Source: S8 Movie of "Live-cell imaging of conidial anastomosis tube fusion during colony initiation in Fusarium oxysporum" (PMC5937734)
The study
The authors grow microconidia (small asexual spores) of the plant-pathogenic fungus Fusarium oxysporum f. sp. lycopersici in liquid medium in glass-bottomed chambers. They use live-cell imaging to describe germ tubes and conidial anastomosis tubes (CATs), which are cell protrusions that can connect spores or germlings, and test which culture conditions favour them.

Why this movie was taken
It is part of the description of the cell surface. Spores and germlings (wild-type strain 4287, as no other strain is specified) are in 1% potato dextrose broth with 25 mM NaNO3 at room temperature. Green is concanavalin A conjugated to Alexa Fluor 488, a lectin that binds α-mannose and α-glucose residues of α-mannans and α-glucans in the cell wall. Single panel, green fluorescence only, confocal microscope; one image about every 3 min for about 1 h 53 min, clock printed at top left. Scale bar 10 µm.

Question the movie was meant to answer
How is the concanavalin A label distributed over the surfaces of spores, germ tubes and CATs, and does it change over time?

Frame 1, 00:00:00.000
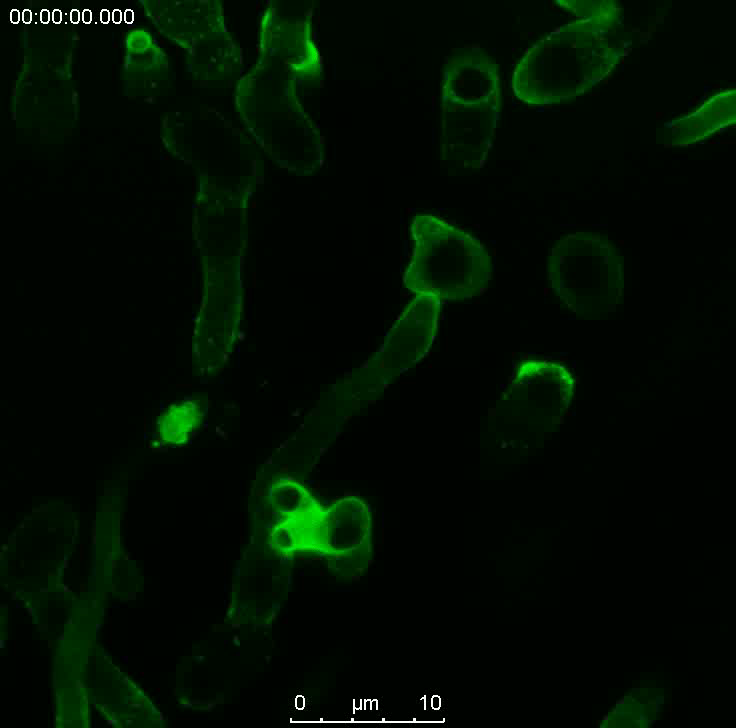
Fusarium microconidia are starting a colony here. Each spore swells and sends out germ tubes that explore and feed, and some cells also make CATs, short protrusions that home toward a neighbour, stick and can fuse with it, so that germlings may share cytoplasm and nuclei. All of this happens through a wall that must yield at growing tips while holding against turgor. In filamentous fungi generally, chitin and β-glucan form the inner scaffold, and mannose-rich glycoproteins and α-glucans are common nearer the outside. Concanavalin A reports where those α-linked sugars are exposed, and the movie asks whether that exposure differs between spores, germ tubes and CATs, or shifts with growth.

At the start, many spores have already germinated. The lectin outlines cell surfaces and leaves interiors dim, as expected if it stays outside, but exposure is very uneven. Several germ tubes carry only faint, speckled label, while some spores have a continuous rim or one strongly labelled end. The strongest label fills the space between a cluster of touching cells, probably secreted, glycan-rich adhesive matrix, although multivalent concanavalin A could itself help bind cells together. Higher up, a slender tube's tip abuts a spore; this may be CAT contact, but surface label cannot show whether they have fused.

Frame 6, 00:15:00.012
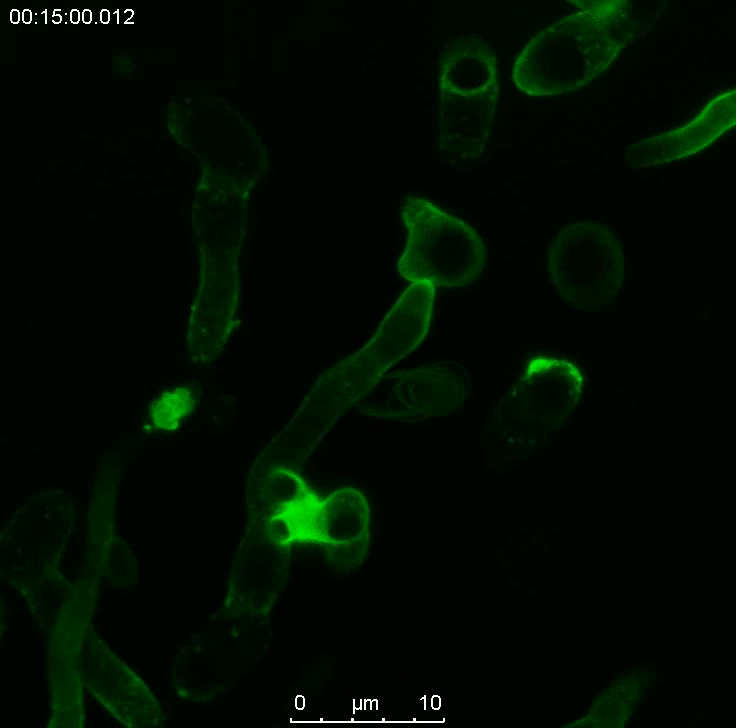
One germ tube at the upper right is growing by tip extension, advancing about 2 µm in 15 minutes. Its apex stays fainter than its flanks, so new wall probably leaves the tip with few exposed α-mannose or α-glucose residues, or has had less time to bind lectin; a tip sloping out of focus would look similar. In filamentous fungi generally, secretory vesicles deliver wall enzymes and glycoproteins to the apex, and the wall matures behind it.

The spore keeps its heavily labelled end and the glycan-rich material still holds its cluster together. Two small labelled rings sit at the edge of that material, probably cells or tubes cut in cross-section. The upper ring opens and fades as the slender tube beside it sharpens, so a focus shift probably explains both better than glycan turnover. The slender tube stays pressed against its spore, which fits firm adhesion but does not show fusion. The upper-left germling gains a small, strongly labelled knob on its flank, either a side outgrowth or a captured particle.

Not every cell is anchored. One upper-left cell left within three minutes and its neighbours later, while a weakly labelled spore arrived beside the slender tube, its repeated outline suggesting movement during the scan. This is probably passive drift, not homing.

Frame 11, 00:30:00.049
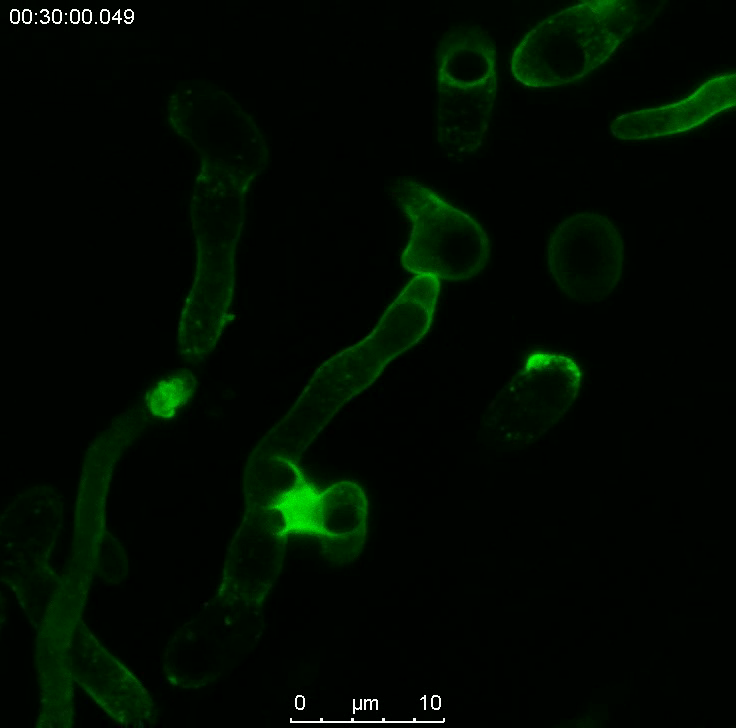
The contact between the slender tube and its spore is holding, while a new boundary comes into view just behind it. From about 24 minutes a curved, concanavalin A-labelled line crosses the tube below its tip and sharpens. It could be a new cross-wall or the edge of an internal compartment. However, a similar arc starts to show over the same minutes inside the large oval spore near the upper-right tube, and a neighbouring spore has had a closed labelled ring inside its outline from the start, so a shared focus shift or overlapping cells are real alternatives. No opening into the spore is visible. The spore's opposite projection lengthens by roughly 1 µm, so it may be starting its own protrusion.

The upper-right germ tube swings sideways, moves forward only about 1 µm and stops advancing by about 24 minutes. As it slows, its apex gains a rounded, labelled rim. Either the apex has levelled into focus, or lectin has now accumulated on wall that was too new to be labelled before.

At lower left, a weakly labelled tube becomes traceable up to a heavily labelled clump, by growth or by rising into focus. The loose spore pivots, drifts off and vanishes by 30 minutes, further evidence against homing. The cluster's glycan-rich material and the capped spore's label persist.

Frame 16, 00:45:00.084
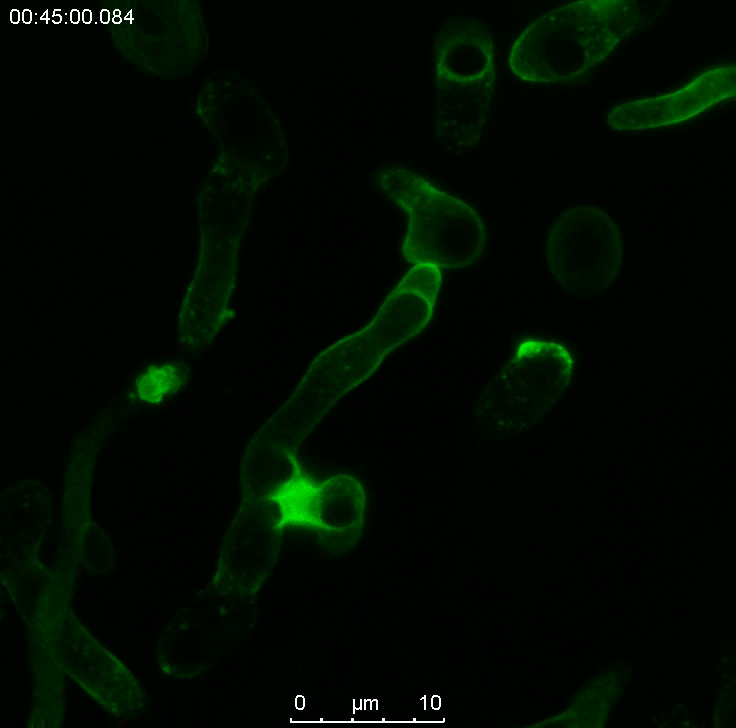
The slender tube stays pressed to its spore, and the curved line behind its tip now forms a sharper, complete dome, making a passing flicker unlikely. Concanavalin A should not readily enter an intact cell, so the dome may be the rounded end of a compartment that has walled itself off behind an emptied or leaky tip. The arc inside the oval spore also persists beside a dim, rounded interior, so the dome is not unique to the contact; two overlapping surfaces remain possible in both, and nothing shows an opening into the contacted spore. That spore's opposite projection reaches roughly 0.5 µm further and its end is now rounded, consistent with slow tip growth, though focus may contribute.

The upper-right germ tube has essentially stalled; it shifts only with its neighbours. The lower-left tube fades while a small neighbouring outline sharpens, probably a focus change, not lost glycans. The upper-left germling pivots about its lower end, its far end swinging about 2 µm, suggesting attachment there, and that end now lies closer to the glycan-rich clump. A loose cell comes and goes beyond it. The tube at the lower-right margin, visible at the start and faint from about 24 minutes, comes back into view, which fits focus and shared drift, not growth. The cluster matrix and spore cap keep their label, so heavy glycan exposure is stable.

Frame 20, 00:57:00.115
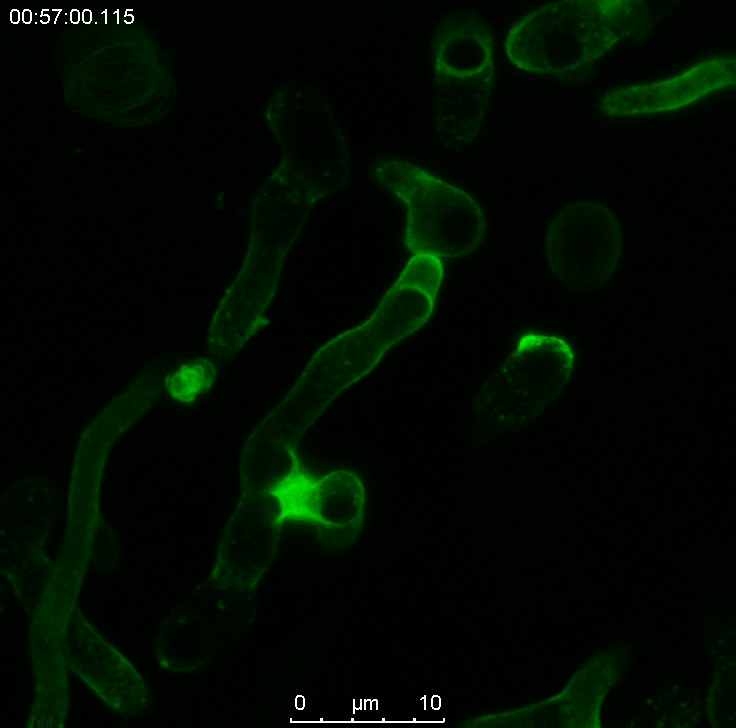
The upper-left germling, the glycan-rich clump and the tip of the lower-left tube now behave as one tethered unit. Around 48 to 51 minutes the germling swings, its far end moving about 4 µm while its lower end and the clump shift about 2 µm together, then all three settle. This supports the earlier inferred attachment and suggests the clump is an adhesive pad joining tube to germling, though added lectin could contribute. The tube is again traceable to the clump, so its earlier fading was indeed focus, not glycan loss. By contrast, the unattached cell beyond it keeps wobbling.

The slender tube's domed boundary persists and diffuse label in the chamber beyond it is at least as strong, favouring a lectin-accessible, probably sealed-off tip over intact cytoplasm. There is still no visible opening into the spore. That spore's opposite projection moves with the cell without clear elongation, so growth there has slowed or paused. The upper-right tube remains stalled, and more of a bent tube enters at lower right, probably by drift.

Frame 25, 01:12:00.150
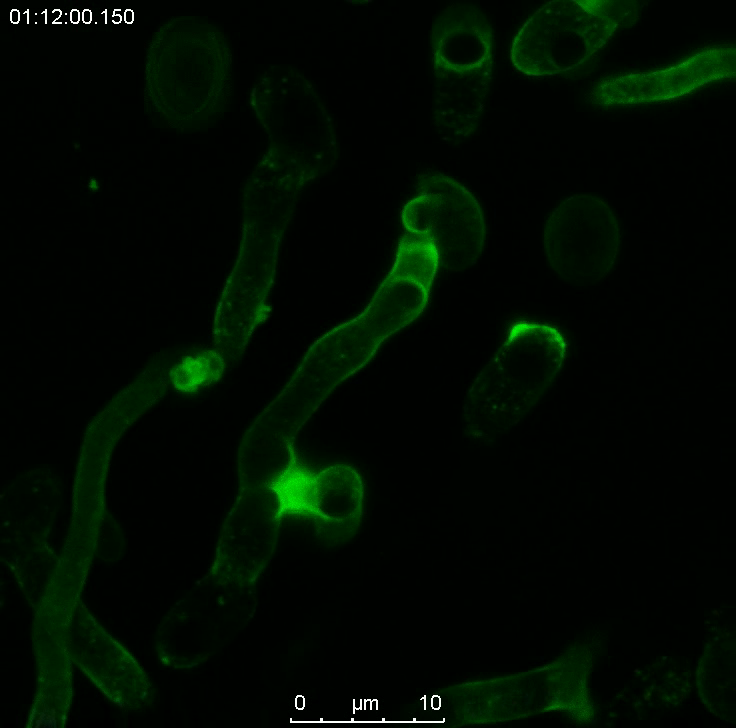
The spore at the slender tube's tip is pivoting on its contact, and the junction is changing shape without coming apart. The spore's projection swings upright mainly between 57 and 60 minutes, its end moving nearly 2 µm, and its rounded end is then seen sharply, up to about 4 µm long. At 66 minutes a rounded, strongly labelled bulge about 2 µm wide stands out beside the contact, and the projection fades by 69 minutes, as expected if the spore tips it out of focus; a walled tube would not normally retract that fast. The spore has had a small side lobe at just this place since the movie began, so the bulge is most likely that lobe rolling into view, not sudden new growth. The tube's once-rounded end now looks flattened or partly open, perhaps through tilt, while the dome behind it persists. Label at the contact is strengthening. Surface label still cannot establish fusion.

The upper-left germling's lower end now reaches roughly 1 µm farther beyond fixed wall spots and slides along the clump, with only weak label at its apex. This may be tip growth, although the end could be rising into focus. The clump stays against it as it pivots slightly, supporting tethering; the clump's lobed, ring-like parts suggest it is not uniform glue. A faint halo reaches up to 1 µm beyond the upper-right tube's labelled end, too blurred to call growth. The cluster matrix and spore cap keep their label.

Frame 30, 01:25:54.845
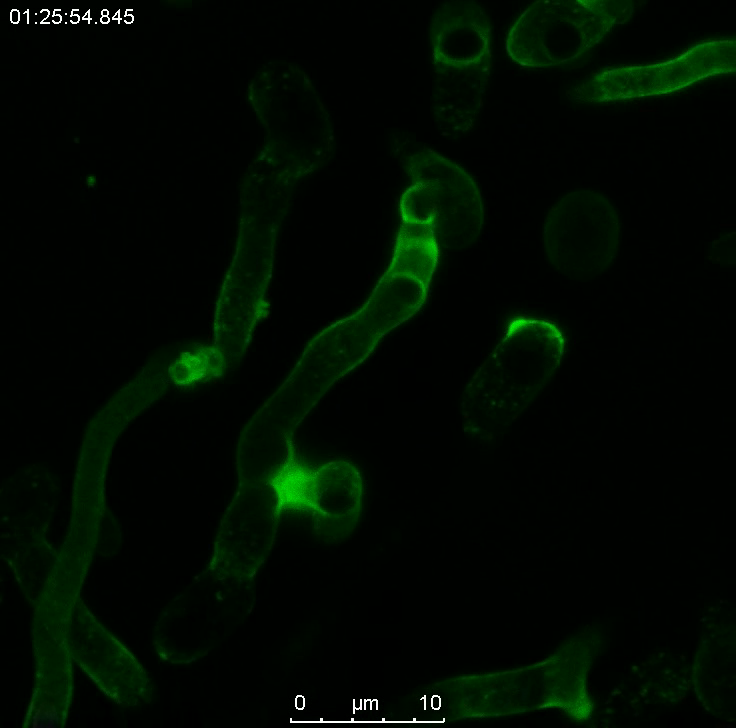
The joint between the slender tube and its spore stays attached and slowly opens out. The rounded bulge moves about 0.5 µm away from the tube's strongly labelled band, and the line closing its base becomes sharper. The spore's projection reappears faintly from about 80 minutes, so tilting, not retraction, hid it, and continued tilting could also explain the bulge's shift; slow growth remains possible. The bulge and the dome both enclose dim interiors, with a concanavalin A-labelled chamber between them. Two intact cell ends facing each other across a lectin-accessible space would look like this, which argues against an open cytoplasmic bridge in this plane.

The upper-right tube has a faint tapered apex that advances steadily from one image to the next and now reaches roughly 1 µm beyond the labelled end. Steady advance makes resumed growth likely, although a tip tilting into the focal plane is not excluded. The upper-left germling's weakly labelled lower end also extends about 0.5 µm farther along the clump, so two tubes may be growing with label-poor tips. The loose upper-left cell disappears within two minutes, while the germling and clump stay joined. The cluster matrix and spore cap keep their label, so heavy glycan exposure remains stable.

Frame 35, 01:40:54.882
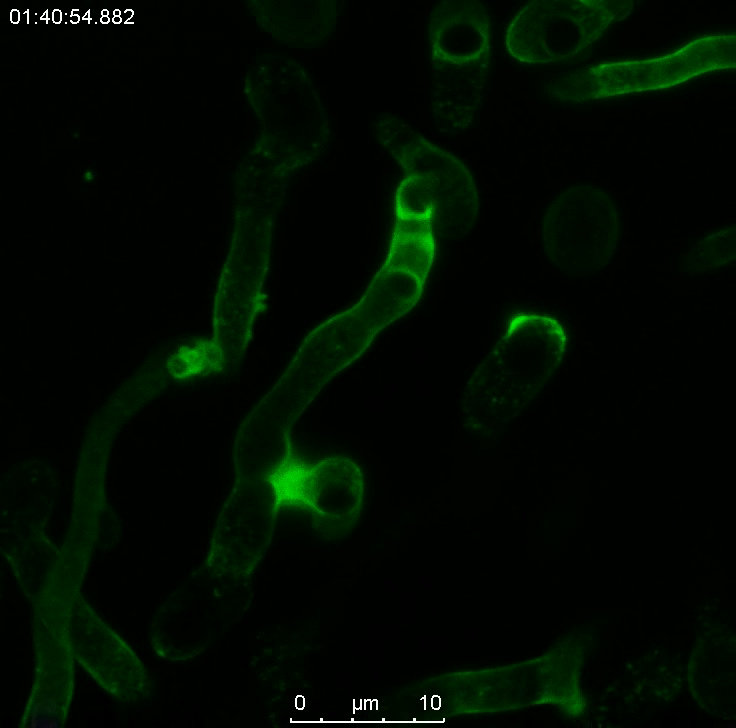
The upper-right germ tube is growing again, and its new wall carries little concanavalin A label. The faint apex has advanced another 1.3–1.4 µm into a rounded tip, leaving about 2 µm of weakly labelled wall, while the strongly labelled wall behind barely moves and ends abruptly. Continued advance makes tilt less likely and strengthens the idea of a label-poor growing apex. The upper-left germling's lower end, pushing past the clump with a faint apex, gives a probable second case. Either new wall exposes fewer α-mannose and α-glucose residues, or too little free lectin remains to coat it.

At the slender tube's contact, the bulge's far edge moves about 0.5 µm outward, and the line closing its base brightens by more than a quarter while the cluster matrix does not. Lectin may therefore still be binding at the contact, which weakens the idea that it has all been used up, though a focus change or movement of lectin already bound could also brighten it. Bulge, labelled chamber and dome keep their order, still more consistent with separate compartments than an open bridge in this plane. The spore's projection looks longer by about 1 µm and clearer, through growth, further tilting or both.

Loose cells drift through, while the cluster matrix, spore cap and tethering clump stay labelled.

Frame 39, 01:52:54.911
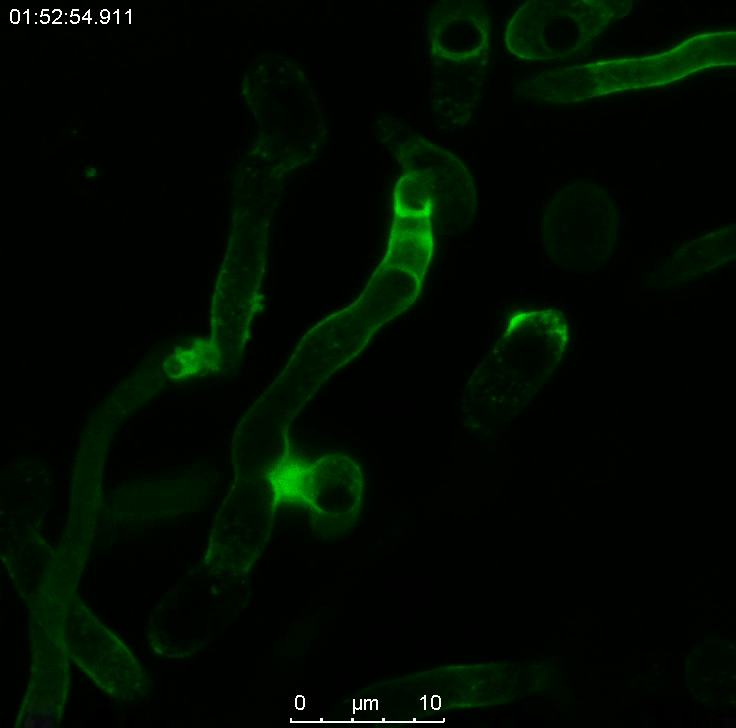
The upper-right germ tube keeps extending and shows where it builds wall. Its tip advances about 1.2–1.5 µm in 12 minutes, roughly its pace at the start of the movie, while the edge of the strongly labelled older wall barely moves. The weakly labelled zone therefore lengthens to about 4 µm, as expected if new wall is inserted at the apex and the older flank does not stretch. Tilt now explains this poorly. Wall built early in the movie gained strong label within minutes, whereas this zone has stayed faint, so either the wall differs or less free lectin reaches it; the two cannot be separated. Another faint, tapered tube extends farther into view at the right margin, by growth or drift.

At the slender tube's contact, the dome stays closed, and bulge and chamber persist, so nearly two hours of attachment give no visible sign of fusion in this plane. Label there is now about 45% stronger than at the start, while the cluster matrix has lost about a fifth. The bulge's interior is less dim than before, through lectin entry or glare from its bright base. The lower-right tube loses its flared, labelled end from view between 103 and 106 minutes as a speckled neighbour also fades, so focus or tilt is likely. A loose cell turns beside the cluster without attaching. Matrix, clump and spore cap remain labelled.

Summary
Fusarium germlings extend by adding wall at their tips. They also meet and adhere to neighbours, some through possible CATs. Concanavalin A reports where α-mannose and α-glucose residues are exposed on these walls. At the start, spores and tubes already differed strongly in label, and the brightest label lay between touching cells. The upper-right germ tube advanced until about 24 minutes, stalled, then resumed between about 70 and 86 minutes. By 113 minutes its weakly labelled end was about 4 µm long, ahead of older wall that kept its label. The slender tube stayed attached to its spore throughout. A labelled dome came into view behind its tip from about 24 minutes. The spore's projection swung upright at 57–60 minutes, and a rounded bulge, most likely a side lobe present from the start, stood out at the contact from 66 minutes. The joint then opened out, with a lectin-accessible chamber between bulge and dome. No fusion was visible in this plane. Near 48–51 minutes the upper-left germling and a labelled clump moved together, suggesting tethering. That germling's weakly labelled lower end then extended past the clump by roughly 2 µm, probably growth, while loose cells drifted past.

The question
The movie answers this partly. Label is uneven in every frame: some spores have rims or one strong cap, other spores and tubes are faint or speckled, and the material between cells is strongest. The cap holds steady from 0 to 113 minutes; the cluster material and clump persist but lose about a fifth of their peak brightness, which bleaching or focus could explain. Two kinds of place change: growing tube ends gain weakly labelled apices (one clear, one probable), and the slender tube's contact gains labelled boundaries and brightens by about 45%. In another fungus, Scedosporium boydii, germ tubes bind this lectin more strongly than their mother spores (PMC4454578); here tubes range from strong to faint, so no such simple rule holds. Focus, tilt, drift and lectin supply limit comparisons of intensity. With one possible CAT and unproven fusion, a CAT-specific pattern cannot be established.

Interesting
1. The slender tube may have sealed off its tip. Its dome points into a labelled chamber, as a septum bulging into a dead compartment or a tip regrowing inside it would. A similar arc appeared in the oval spore over the same period, so focus or overlap may have revealed the dome instead of the tube making it then. Confidence is moderate for separate compartments and low for cause and timing. Test with z-stacks, a cytoplasmic reporter, a septum stain and a viability dye.

2. The germ tube's late new wall stayed weakly labelled while older wall kept its label. Apical wall may mask or lack these sugars, or free lectin may have run low; brightening at the contact argues, though not conclusively, against complete exhaustion. Confidence in apical growth is high, but in wall chemistry low. Add a second lectin pulse in another fluorophore.

3. One spore kept a labelled polar cap throughout, without visible growth there. This could be an adhesive patch, a detachment scar or wall damage. Confidence in stable polarity is high, but in function low. Track spores from release, label after fixation, and test whether caps predict attachment or germination sites.

